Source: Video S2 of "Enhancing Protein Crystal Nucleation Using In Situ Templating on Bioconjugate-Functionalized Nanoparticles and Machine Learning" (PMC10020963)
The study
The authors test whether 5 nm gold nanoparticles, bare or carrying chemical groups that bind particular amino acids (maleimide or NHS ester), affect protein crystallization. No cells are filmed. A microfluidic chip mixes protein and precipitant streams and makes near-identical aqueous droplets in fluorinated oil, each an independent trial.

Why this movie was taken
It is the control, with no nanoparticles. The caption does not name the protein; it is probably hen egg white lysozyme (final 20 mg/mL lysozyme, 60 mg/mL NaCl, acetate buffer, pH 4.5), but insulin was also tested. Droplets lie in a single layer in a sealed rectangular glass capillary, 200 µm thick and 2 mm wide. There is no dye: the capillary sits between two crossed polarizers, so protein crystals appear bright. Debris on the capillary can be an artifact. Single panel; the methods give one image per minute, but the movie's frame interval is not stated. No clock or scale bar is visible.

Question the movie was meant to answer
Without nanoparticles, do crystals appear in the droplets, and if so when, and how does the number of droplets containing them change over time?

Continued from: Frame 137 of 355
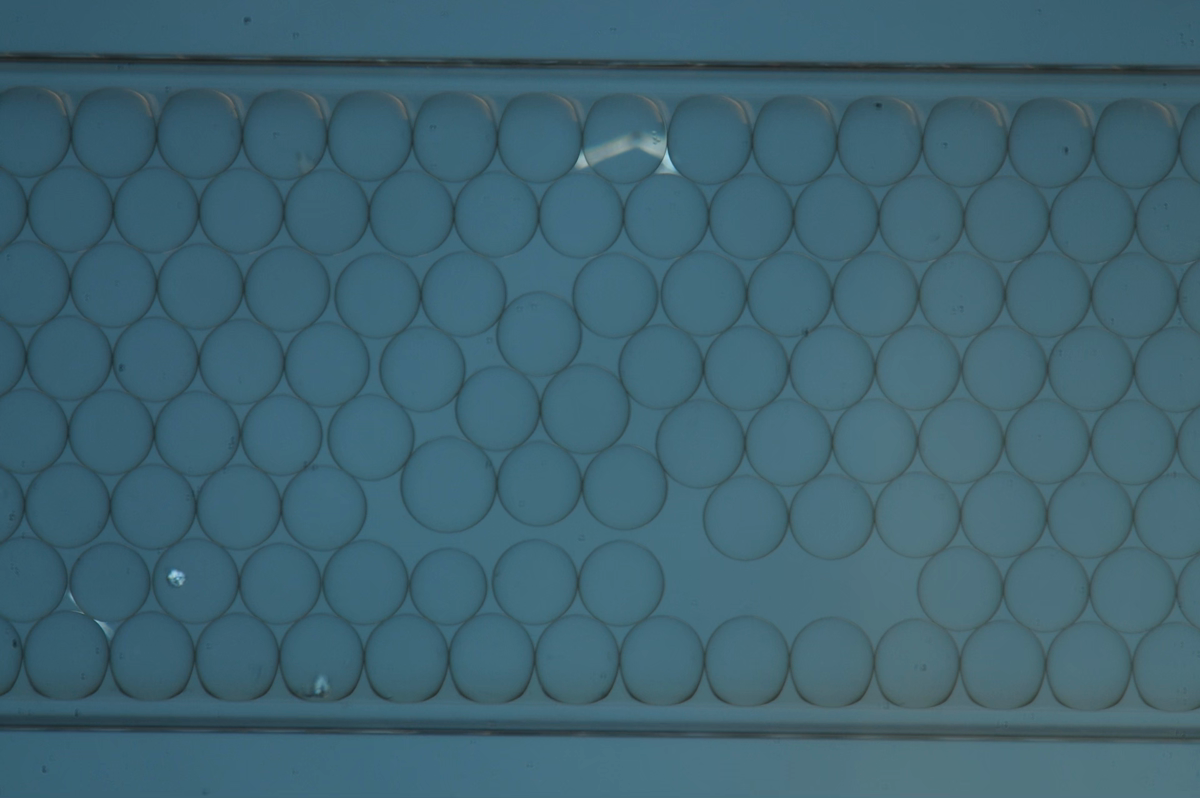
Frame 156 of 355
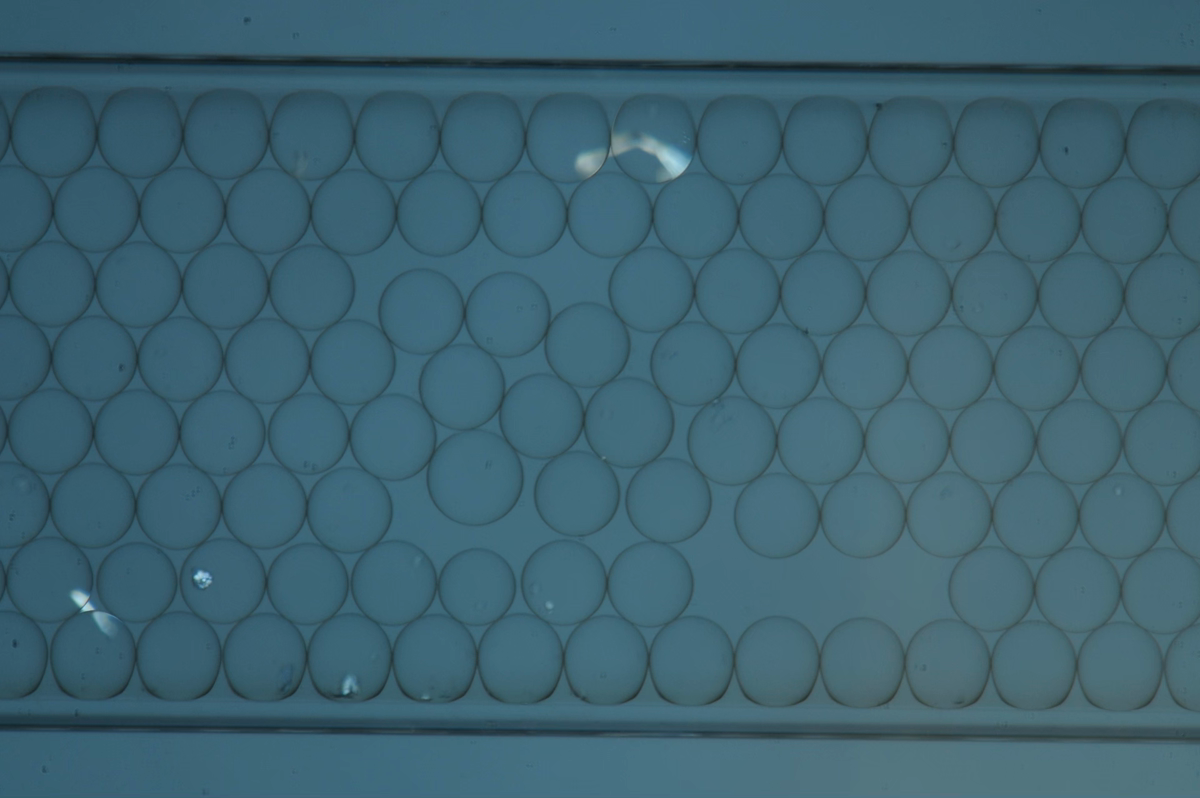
Nucleation is speeding up: about sixteen of roughly 105 largely visible droplets now carry crystals or likely crystals, against four before. A bright point appears about midway through the interval in the row next to the wall-side row, four droplets downstream of the first cluster, and others emerge in the wall-side row, around the loosened region and far downstream. Each stays with its droplet and brightens or darkens steadily while the array advances by about a third of a diameter, as crystals gaining protein would and debris on the glass would not.

About five of these droplets already hold two or more separate bodies. If nuclei formed independently at the same low rate everywhere, fewer than one positive in ten should hold more than one, so some droplets are probably more prone to nucleate, or a first crystal promotes others. Positive droplets also touch one another about twice as often as random placement would give. That could reflect slightly different mixtures in droplets made close together, and only less probably seeding through the oil.

The wall-side crystal brightens and broadens further, and the first cluster enlarges a little. Droplets in the loosened region, the large one included, reshuffle quickly around mid-interval without merging, so the trials stay separate.

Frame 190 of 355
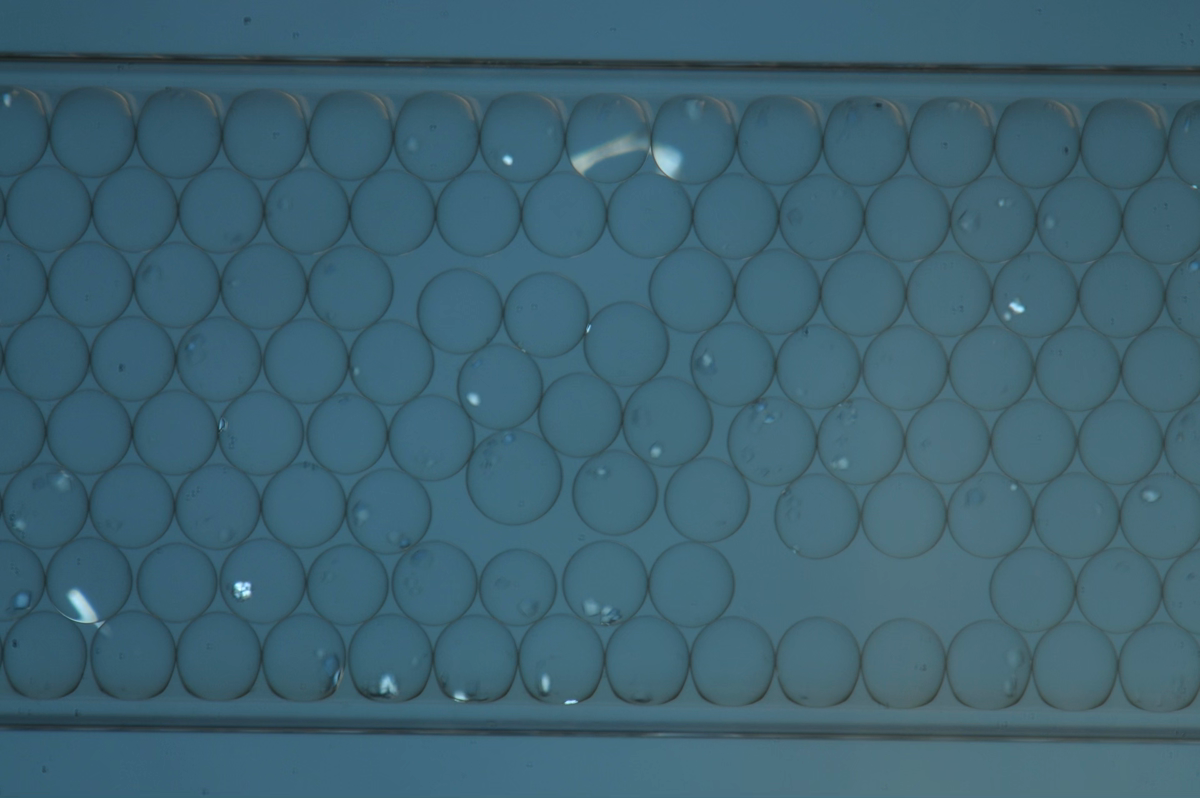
Crystallisation is now widespread: about half of roughly 105 largely visible droplets carry crystals or likely crystals, against about sixteen before. The new bodies emerge faint or dark, in every row and at different times, then grow while riding with their droplets as the array advances by nearly half a diameter. That fits protein joining growing lattices.

The chance that a clear droplet becomes positive has risen to between one and two percent per frame. A constant nucleation rate would not give such a rise unless growth delays detection; a rate rising through slow cooling or water loss into the oil is possible, but no droplet shrinkage is evident. Positive droplets now adjoin one another only slightly more often than chance, so mostly independent nucleation still explains the pattern better than seeding.

The third bright positive now holds several separate bodies, and so do many others, which suggests multiple nuclei per droplet. The first cluster shows four bright lobes, probably intergrown crystals in different orientations, and widens only by about a tenth, as depletion would predict. Dim, blurred bodies may be crystals out of focus or near extinction, so the count is approximate.

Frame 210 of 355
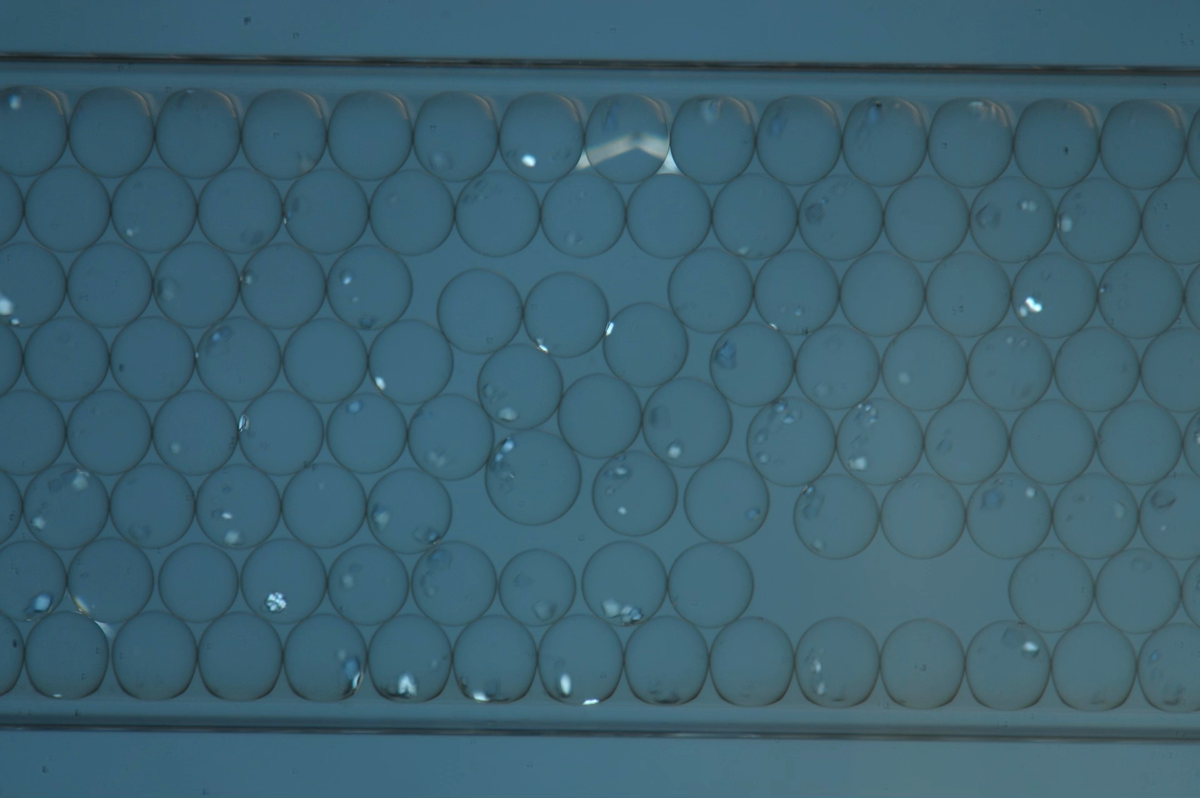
Nucleation continues across the array while earlier crystals grow, so roughly 65 to 80 of about 105 largely visible droplets now carry crystals or likely crystals. The large droplet, which held only small dark bodies and one bright point, now shows several bright ones, and bright points sharpen at the rims of nearby droplets. These bodies travel with their droplets as the array advances by about a fifth of a diameter, whereas the smaller fixed debris collapses to a sliver late on.

Many positives hold several separate bodies while about a quarter of the droplets stay clear. With most droplets positive, chance alone would now give two or more nuclei in about half of them, so multiple crystals are no longer strong evidence for promotion by a first crystal. They do show that one crystal does not quickly suppress more. In smaller droplets, growth of the first crystal can deplete the protein fast enough to leave one crystal per drop (PMC4174877); these droplets, about 260 µm wide, are probably too large for that. The first cluster, however, remains alone.

That cluster turns and shifts early in the interval without enlarging, so it is probably loose in the liquid and has almost stopped growing. The droplets do not measurably shrink, leaving water loss unproven.

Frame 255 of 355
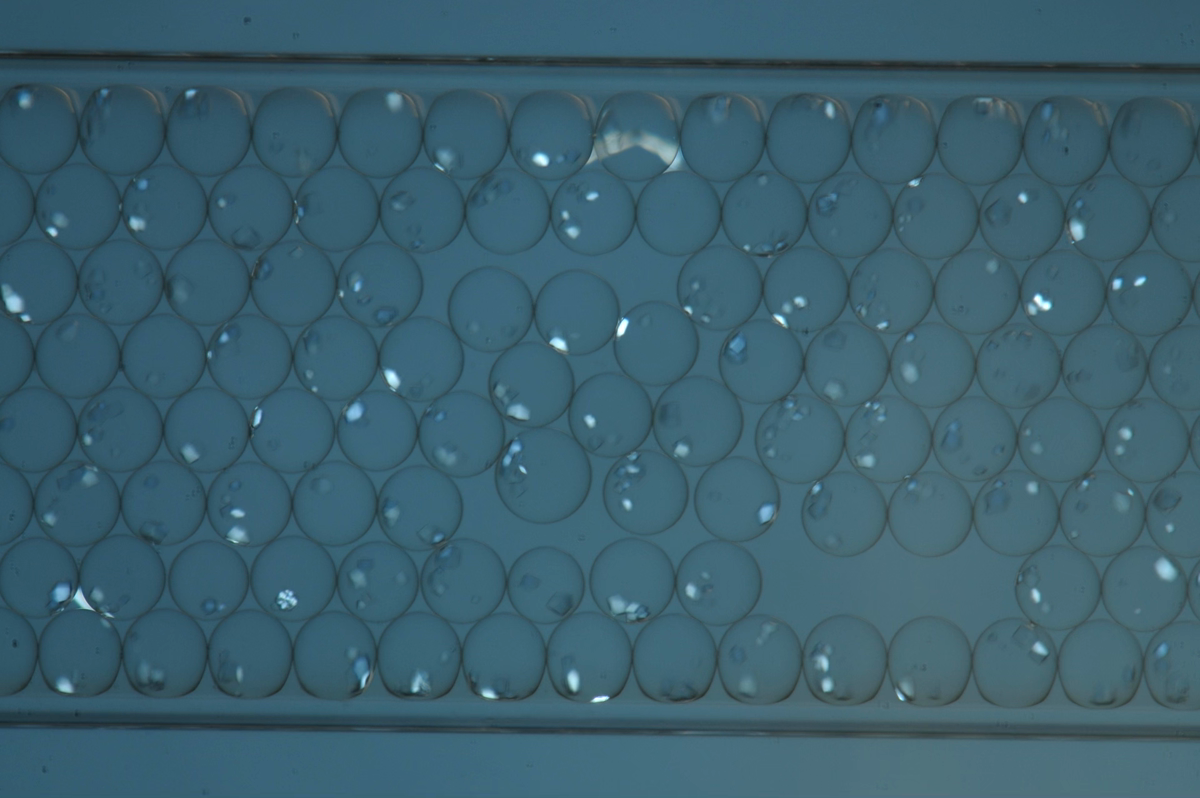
Crystallisation now reaches virtually the whole array: of about 105 droplets largely in view, only one, in the second row from the opposite wall and beside the larger debris, still looks convincingly clear. New positives accumulate gradually rather than in one burst. The droplet just upstream of the first cluster gains a small dark body early in the interval, which then enlarges and brightens. Clear droplets disappear faster than before, at roughly 8% of those remaining per frame against about 2% in the previous interval. Delayed detection of growing nuclei could contribute, as could a rising nucleation rate.

Many established crystals brighten and broaden, and some look angular, as ordered growth predicts. Many bodies instead stay dark or bluntly dim, probably because of their orientation or depth. The first cluster keeps its four lobes, does not measurably enlarge and gains no clear companion, consistent with depleted protein, whereas other droplets gain several bodies.

The array advances only about a tenth of a diameter and comes to rest near frame 224, with no visible merging or shrinkage. The smaller debris brightens in the oil gap without entering the crystal count.

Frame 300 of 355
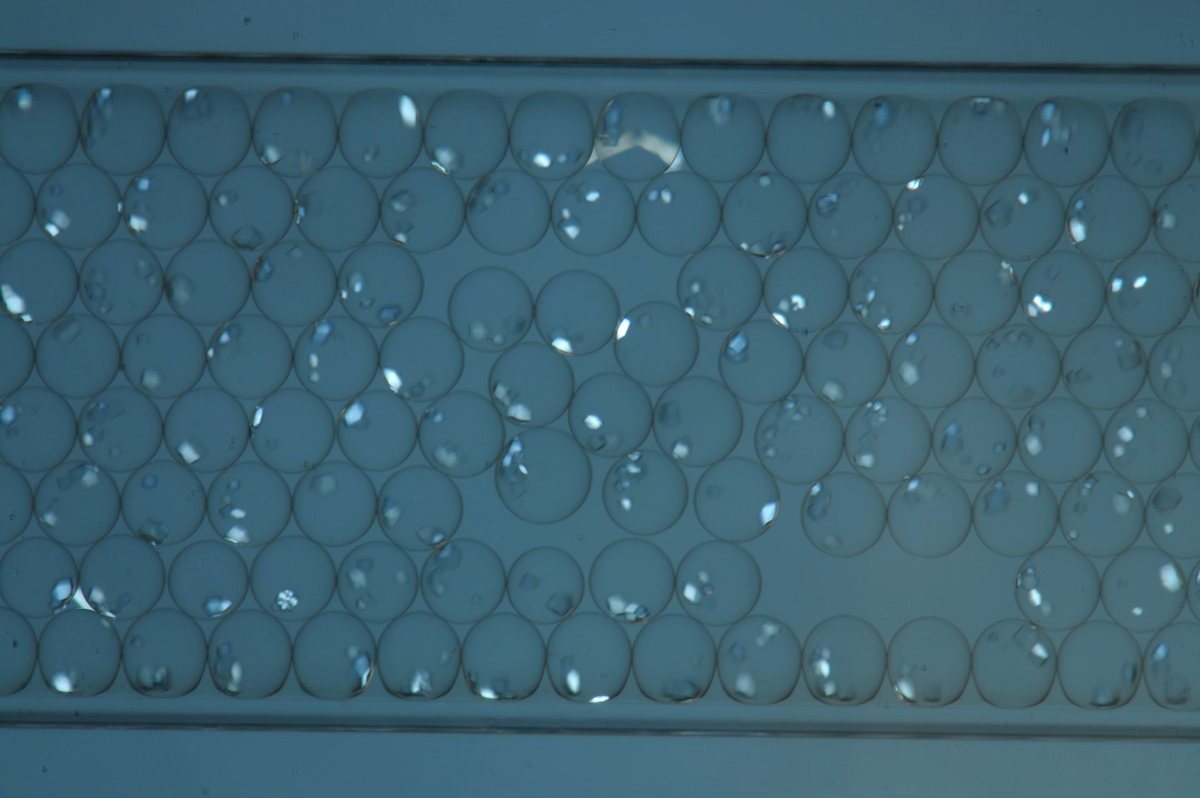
Crystallisation is complete across the array as far as it can be seen: every one of about 105 droplets largely in view now carries a crystal or likely crystal. With only one clear droplet left to convert, the near absence of new positives need not mean a lower nucleation chance per droplet.

That last droplet, in the second row from the wall and beside the larger debris, is a late starter. It is clear at first, gains faint marks between about frames 262 and 270, then shows two separate bright bodies. Their near-simultaneous appearance could reflect several nuclei forming close together, or one crystal promoting others.

Growth continues, because late droplets still hold excess protein: the total bright crystal area rises by roughly two fifths over the interval. It is uneven. One wall-row crystal brightens and lengthens early, then barely changes, which could mean depletion or rotation to a new orientation. Older crystals such as the first cluster hardly enlarge, consistent with protein nearing its solubility limit in those droplets.

The array has stopped, so new bodies must now be recognised by growth rather than travel. The larger debris also keeps its outline, supporting moving droplet edges as the cause of its earlier reshaping.

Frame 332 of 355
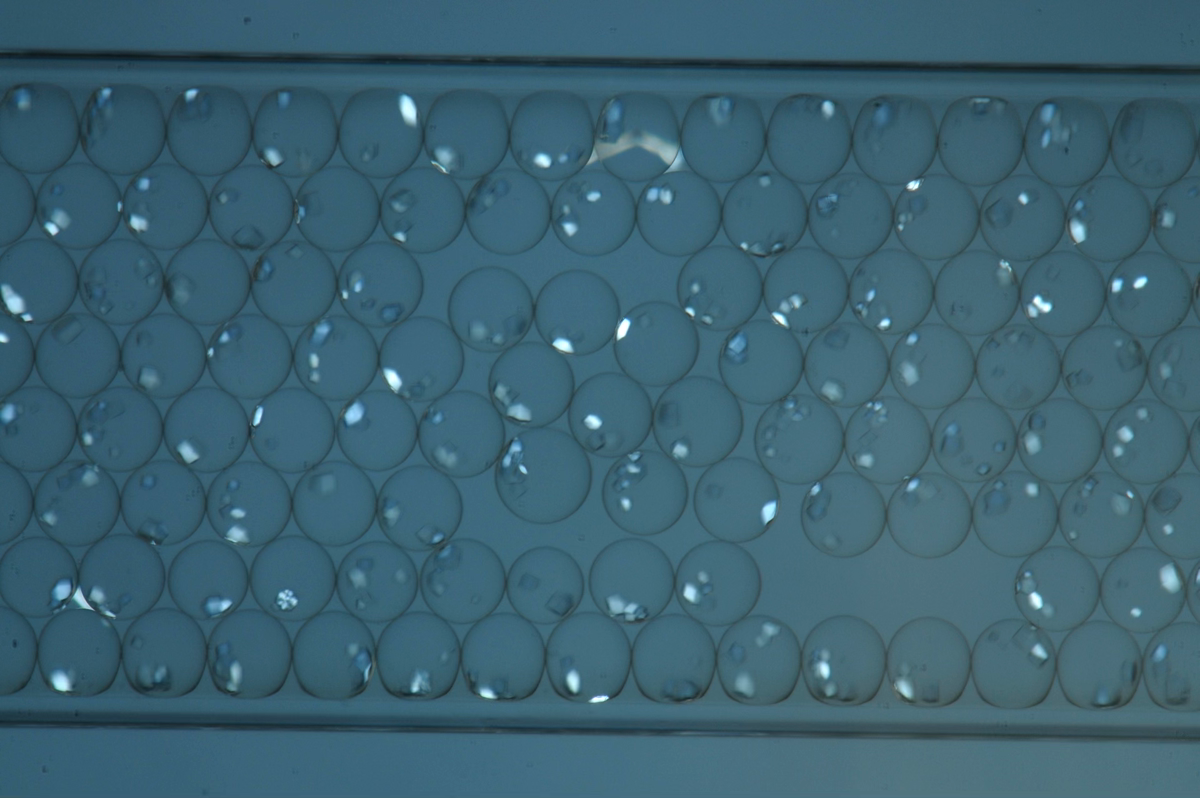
The count has reached its ceiling, since no largely visible droplet remains clear, so the movie can no longer report on nucleation in them. One droplet cut off by the upstream edge of the field gains a bright body from about frame 308, which enlarges and slides a short way while the array stays still. A crystal is therefore probably growing there, but its hidden part prevents saying whether it is that droplet's first.

Growth continues but slows: the total bright crystal area rises by only about a tenth. In the wall row that holds the larger debris, a crystal upstream brightens, and the paired bodies in the late-starting droplet beside the debris become brighter and larger, probably because that droplet still holds excess protein. Most older crystals, including the four-lobed first cluster, barely change, which fits protein approaching its solubility limit. Near that limit, molecules leave a crystal almost as often as they join it.

No crystal visibly dissolves to feed a neighbour, so coarsening is not evident. The droplets stay still, without visible merging or shrinkage.

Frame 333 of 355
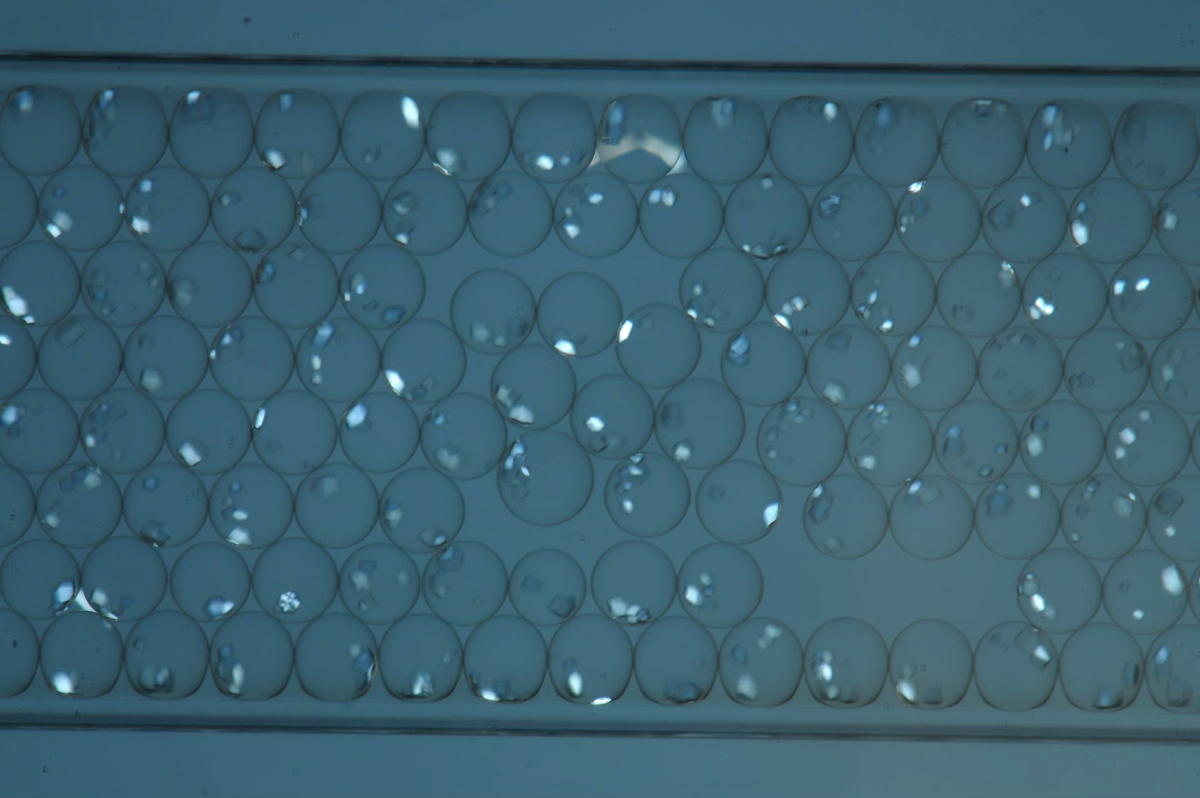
The crystals do not visibly change over this single frame step: no droplet gains a body and none loses one, so every largely visible droplet stays positive. This fits the plateau but cannot show that growth has stopped. Judged against the 2 mm capillary width, the movie resolves only a few micrometres, and lysozyme crystals close to their solubility limit would probably add far less than that in a minute, if that is the frame interval.

The slight shift in this step carries the capillary wall and debris along with the droplets, so it is the view that moves and the droplets stay at rest, without merging. Crystals of very different brightness, including the four-lobed first cluster and the dim blocky bodies in nearby droplets, keep their places and outlines inside their droplets. Most have therefore probably settled or lodged at an interface, so their steady differences in brightness more likely reflect fixed orientation and thickness than different growth rates.

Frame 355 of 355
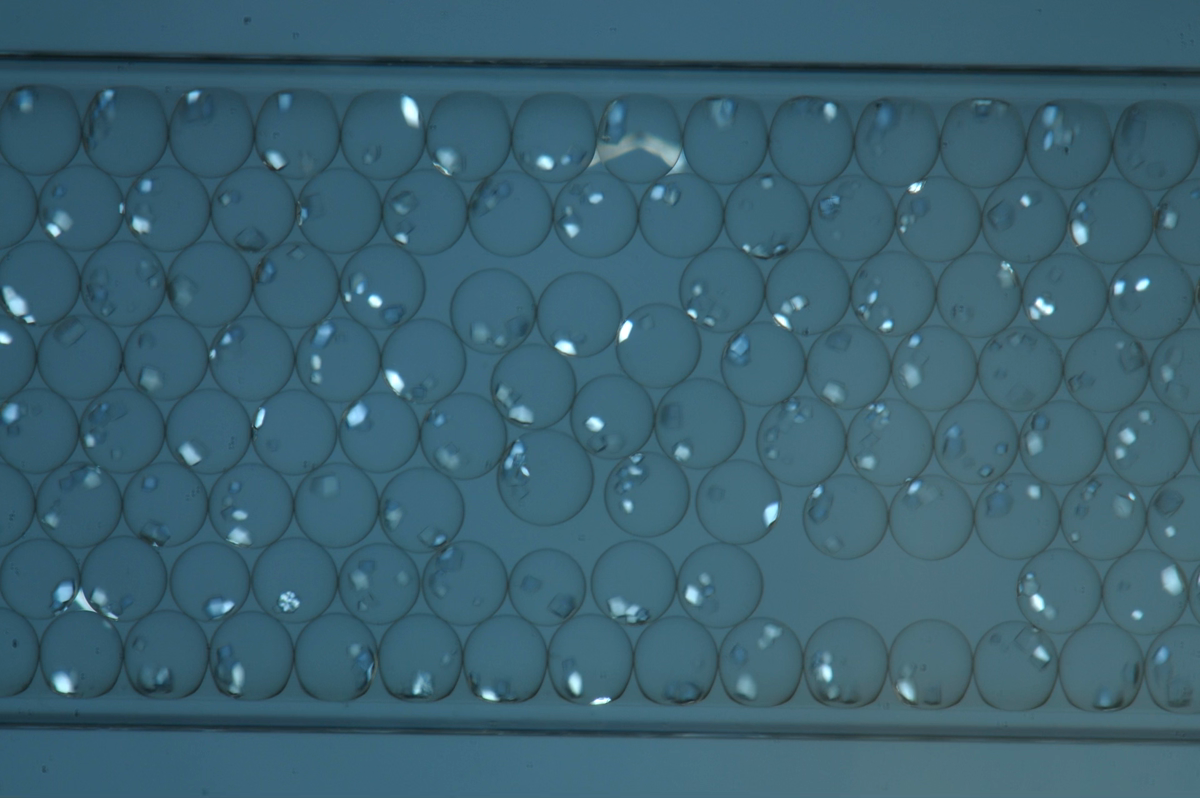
The plateau holds to the end: every largely visible droplet stays positive and no crystal visibly dissolves. Apart from one turning crystal, the total crystal area rises by no more than a few percent, as expected with protein near its solubility limit.

The main change is a crystal moving in a droplet upstream of the loosened region, in the third row from the wall that holds the larger debris. Between frames 337 and 339, one dim body there shifts and turns bright, its bluish neighbour dims slightly, and both then stay that way. That is too sudden for growth at this stage, so a loose crystal probably tipped into a new orientation.

Overall, protein crystallises here without gold: the first two crystals emerge by about frame 90, about half the droplets are positive near frame 190, and all but one by frame 255. The long lag and scattered onsets fit mostly independent nucleation, but the surge suggests delayed detection or a rising rate. Whether gold shortens the wait needs the nanoparticle movies.

